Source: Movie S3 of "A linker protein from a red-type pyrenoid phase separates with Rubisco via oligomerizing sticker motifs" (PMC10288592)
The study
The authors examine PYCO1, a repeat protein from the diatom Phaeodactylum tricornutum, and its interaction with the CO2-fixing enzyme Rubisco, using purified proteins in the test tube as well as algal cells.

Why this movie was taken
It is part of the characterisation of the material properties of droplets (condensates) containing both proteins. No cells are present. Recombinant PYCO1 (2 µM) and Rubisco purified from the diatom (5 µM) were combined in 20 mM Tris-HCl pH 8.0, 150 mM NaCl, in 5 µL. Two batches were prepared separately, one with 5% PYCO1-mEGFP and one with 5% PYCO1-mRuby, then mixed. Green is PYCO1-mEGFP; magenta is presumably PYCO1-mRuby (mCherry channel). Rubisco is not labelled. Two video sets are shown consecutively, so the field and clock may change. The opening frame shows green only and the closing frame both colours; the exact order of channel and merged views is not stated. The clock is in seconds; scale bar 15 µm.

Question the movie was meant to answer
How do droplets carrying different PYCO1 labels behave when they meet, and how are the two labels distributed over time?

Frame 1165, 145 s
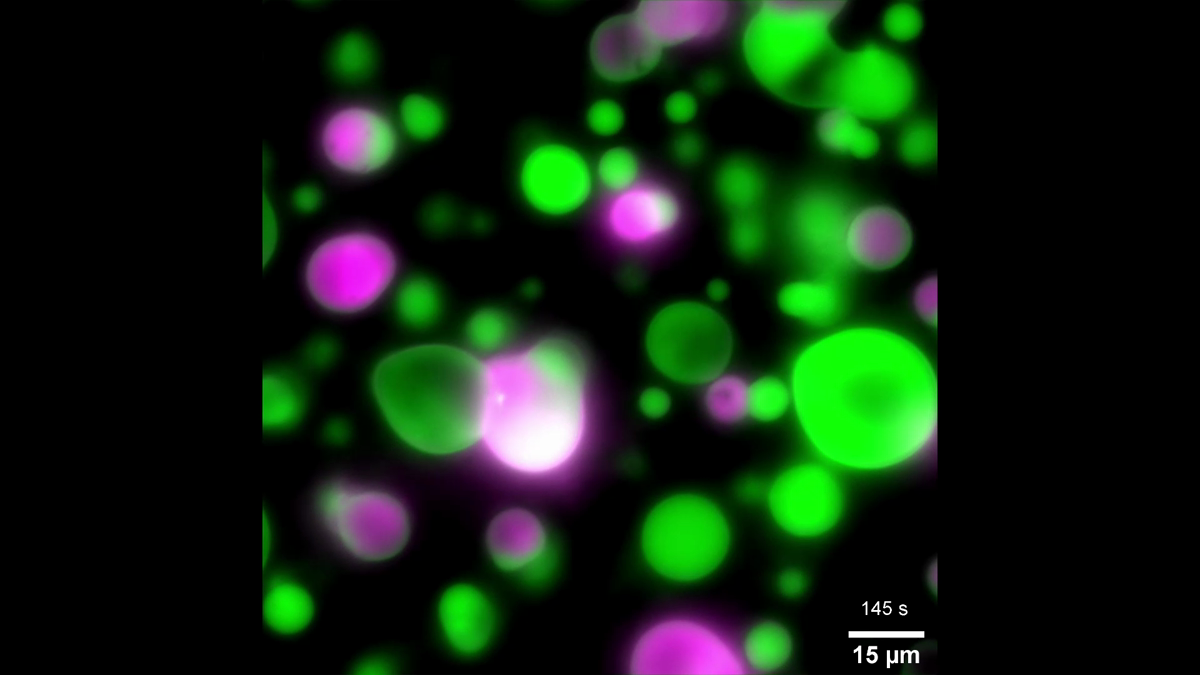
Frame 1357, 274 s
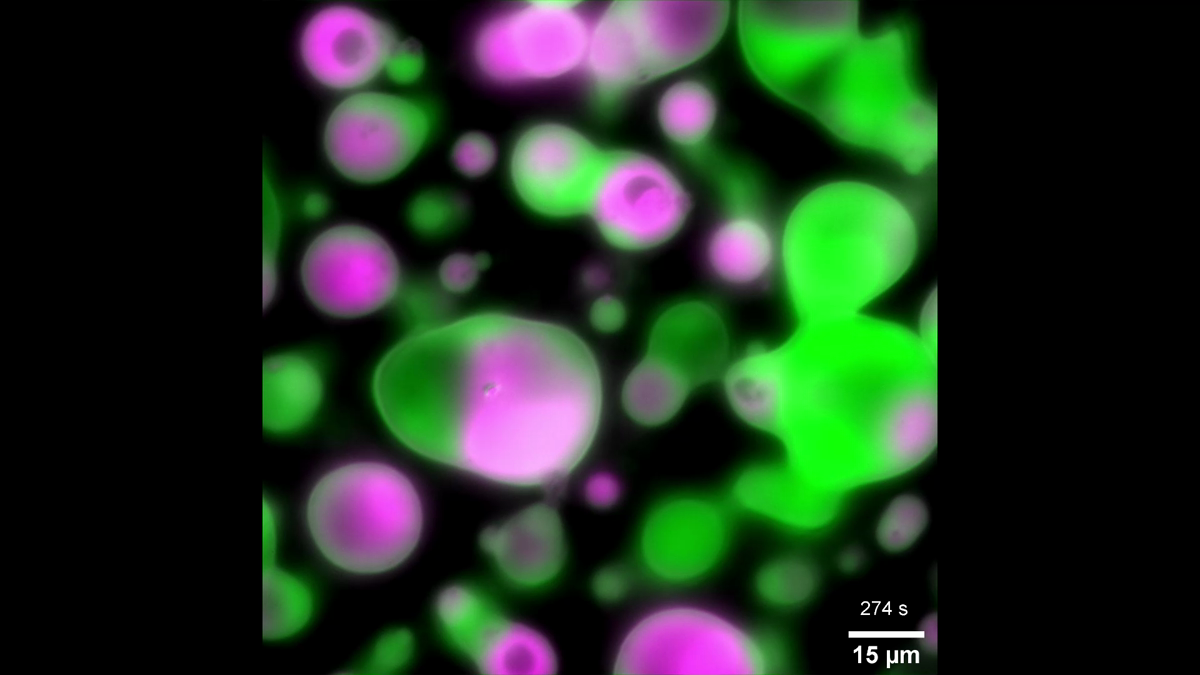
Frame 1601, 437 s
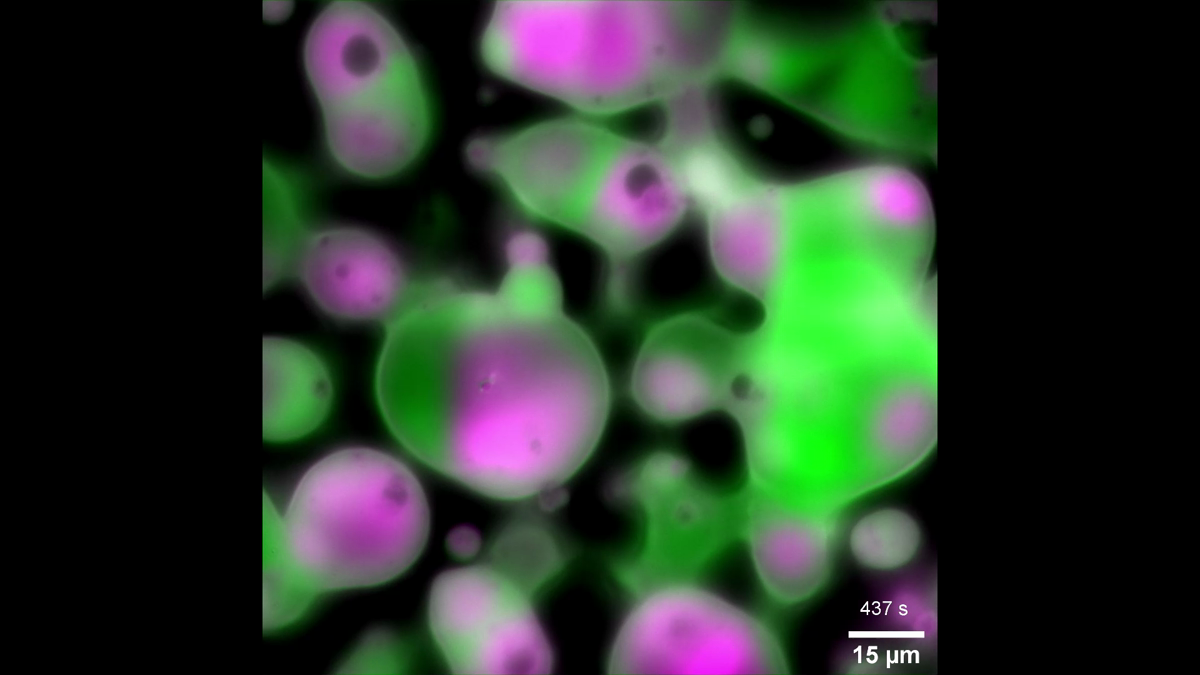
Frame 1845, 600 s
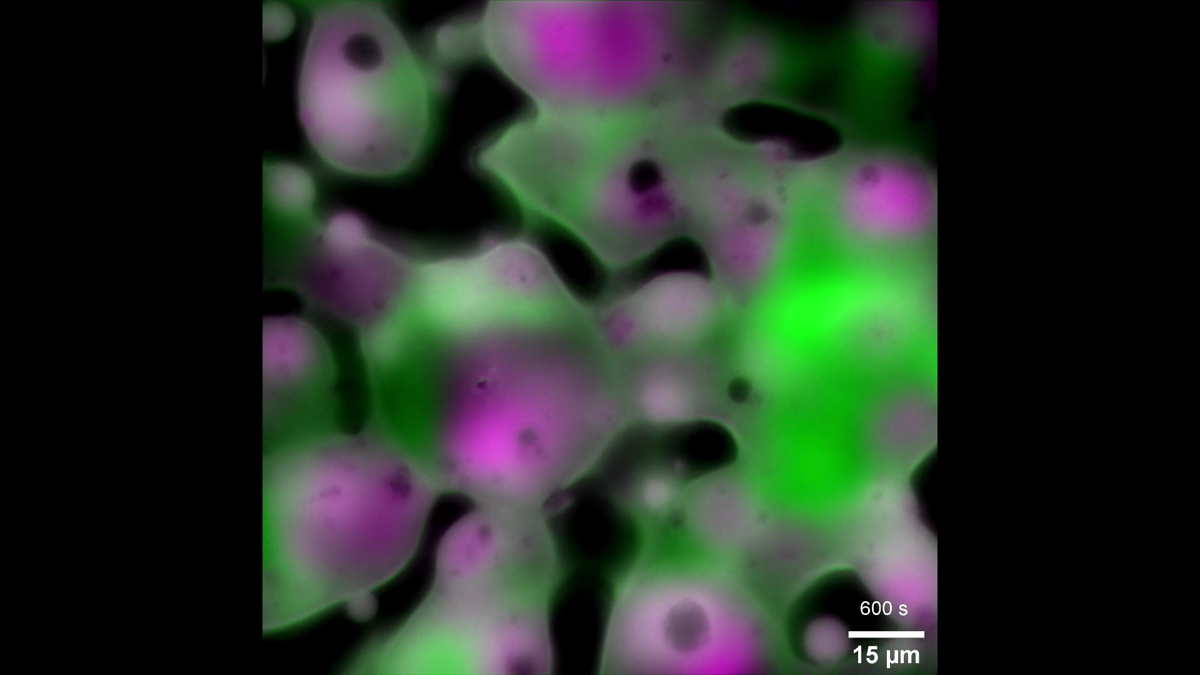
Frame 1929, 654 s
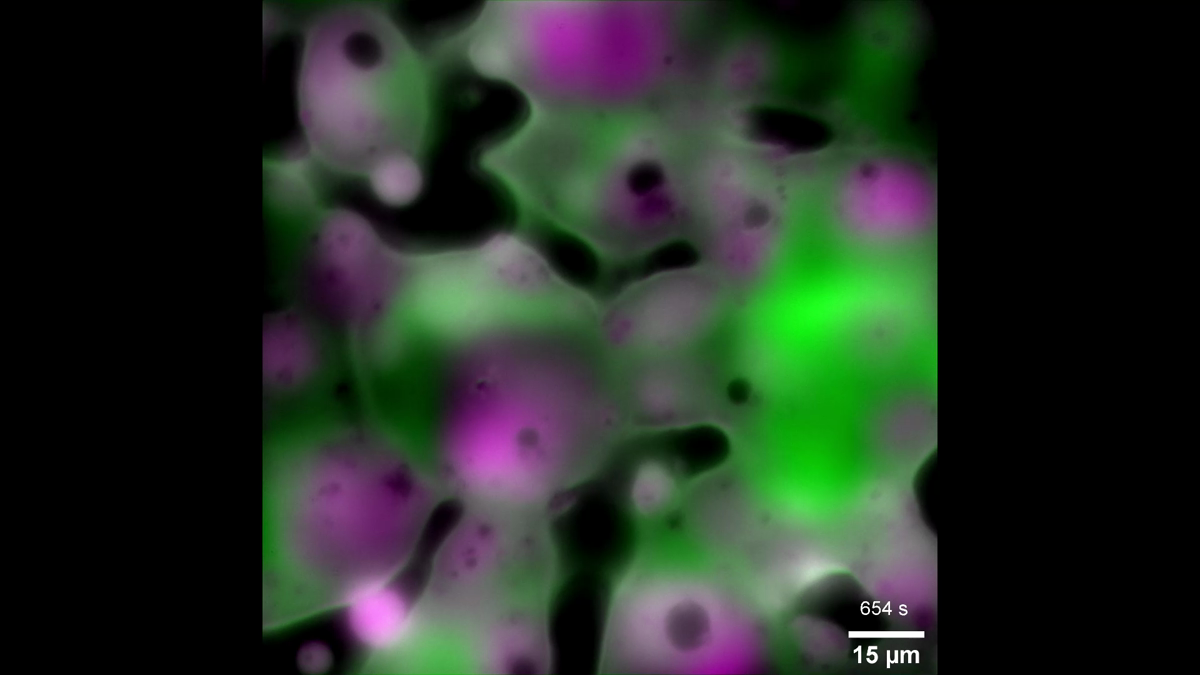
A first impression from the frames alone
Irregular, multi-lobed dark inclusions coarsen into single round, darker ones inside the condensate. Seen: the small mRuby droplet holds a mottled cluster of dark lobes from about 177 to 288 s. It becomes one compact dark spot by about 400 s, which stays round and sharp to 654 s and looks darker as the droplet is absorbed. The dark core in the upper-middle chain also goes from an arc or partitioned shape (about 211-330 s) to a more uniform hole with a sharp edge. Inference: rounding and merging suggest fluid inclusions with their own interfacial tension, either trapped buffer or a second PYCO1-poor phase. Solid debris or a bleach pattern would not round up. A double emulsion would mean that the condensate cannot quickly clear solvent or excess Rubisco through its viscous interior. The earlier notes used darkness and persistence as evidence, whereas coarsening tests whether the inclusions are fluid.

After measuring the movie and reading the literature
Dark pockets inside Rubisco droplets become round
In one test-tube sample of diatom Rubisco and its linker protein, two irregular dark pockets inside the droplets became round within minutes, as liquid bubbles in a thick fluid would, but what fills them, and how much is movement through the focal plane, was not tested.

The tests that would decide this, a z-stack, an inert dye and labelled Rubisco, do not exist for this movie. What follows rests on one focal plane and six hand-picked holes in one sample.

Two of the six become round. In the small mRuby droplet a ring of lobes at about 200 s becomes a C and, by 300-330 s, a disc, in both channels. Circularity rises from about 0.6-0.8 to 0.9 or more in red and from 0.45-0.7 to 0.9 or more in green. In the chain droplet a thin arc becomes a crescent and then a disc, with edge irregularity falling from 0.27 to 0.09.

Complete merging was seen in neither. The small inclusion's right lobe fades and lingers as a smudge; the chain hole keeps an unabsorbed GFP-poor neighbour. Nor is this only rearrangement: the chain hole's red radius rises from 1.9 to 3.1 µm, and a bottom hole appears at about 412 s and reaches 3.9 µm. The bottom hole starts as a blur, which focus could produce.

Checking overturned one of my own measurements. A top-left hole had seemed to shrink; its profile centre was off, and fixed crops show a nearly constant size. One member of a neighbouring pair fades as the other grows darker, but its radius is too uncertain to show transfer. The late darkening is mostly fading surround and a clipped display.

The small droplet's core was present at 138 s, before fusion, so that fusion did not trap it.

I favour fluid, PYCO1-poor pockets for the two rounding holes, about 60%. Debris would not round, the chain edge does not sharpen as its radius rises, and minute-scale relaxation fits the paper's slow condensate. Vertical drift or settling is the main rival at about 25%. Buffer, a glass-side pocket and a Rubisco-rich phase cannot be told apart.

It is not replicated. The first sample has one small dark-core candidate, not followed, and Movie S2 shows none in smaller PYCO1-only droplets.

The passages read, Figs 3, 4 and S5 do not describe holes; S5F shows the other field. The nearest known result is PMC9908939, where biopolymer-poor droplets nucleate inside slowly equilibrating condensates. EPYC1 papers PMC6265248 and PMC13481261 returned no vacuole passages. What remains new is a small, unreplicated Rubisco-linker instance of a known behaviour, with trigger and contents unknown.

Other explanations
1. Focus, settling or thinning: a pocket of fixed shape moves relative to the plane, so successive sections look like ring, crescent and disc. About 25% as the main cause for the two rounding holes, higher for the bottom and pair holes. For: droplets visibly sink into focus; blurred onset; fading lobe. Against: continuous shape sequence and no edge sharpening in the chain. Holes differing in behaviour argues only against a uniform focus shift.
2. Buffer pocket at the glass made as droplets wet and fuse: about 10%, overlaps with the fluid reading. For: outer buffer gaps become enclosed. Against: core present in a still separate, round droplet.
3. PYCO1-poor, Rubisco-rich phase: about 5-10%; not testable, Rubisco unlabelled.
4. Solid debris: under 5% for the two rounding holes; not excluded for the static top-left hole. A fixed angular object in the first sample stays angular.
5. Bleaching, compression or saturation: under 3% for existence; display clipping explains most late darkening.

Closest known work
Nearest: PMC9908939 (opened by passages): biopolymer-poor droplets nucleate inside condensates when composition or temperature changes faster than diffusion; trapped droplets fuse. Same: dilute-looking pockets in a slow condensate. Differs: poly-rA/PEG and stress granules with a known trigger. Left as new: only the instance in PYCO1-Rubisco, trigger unknown.
PMC10275875 (opened by passages): vacuoles grow and burst in DNA nanostar droplets; differs, enzyme-driven.
PMC6265248 (opened by keyword): EPYC1-Rubisco droplets coalesce into a large homogeneous droplet; no vacuoles in returned passages.
PMC13481261 (opened by keyword): synthetic EPYC1 pyrenoids; no match for vacuole, hollow, void, cavity, double emulsion or coalescence.
PMC10288592 (source).
No Rubisco-linker vacuole report surfaced in checks.

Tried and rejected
Top-left shrinkage: artefact of off-centre profiles, retracted after a check. Volume transfer between paired holes: radius of old hole too uncertain. Automatic counts and error-function fits unreliable. First small-hole track locked on outside buffer. Trapping by the fusion seen: rejected for the small droplet. Late darkening as emptying: not supported. Dark core of the largest GFP body: broad, faint, near saturation, not counted. First draft's claim of no holes in sample 1 softened after a check.

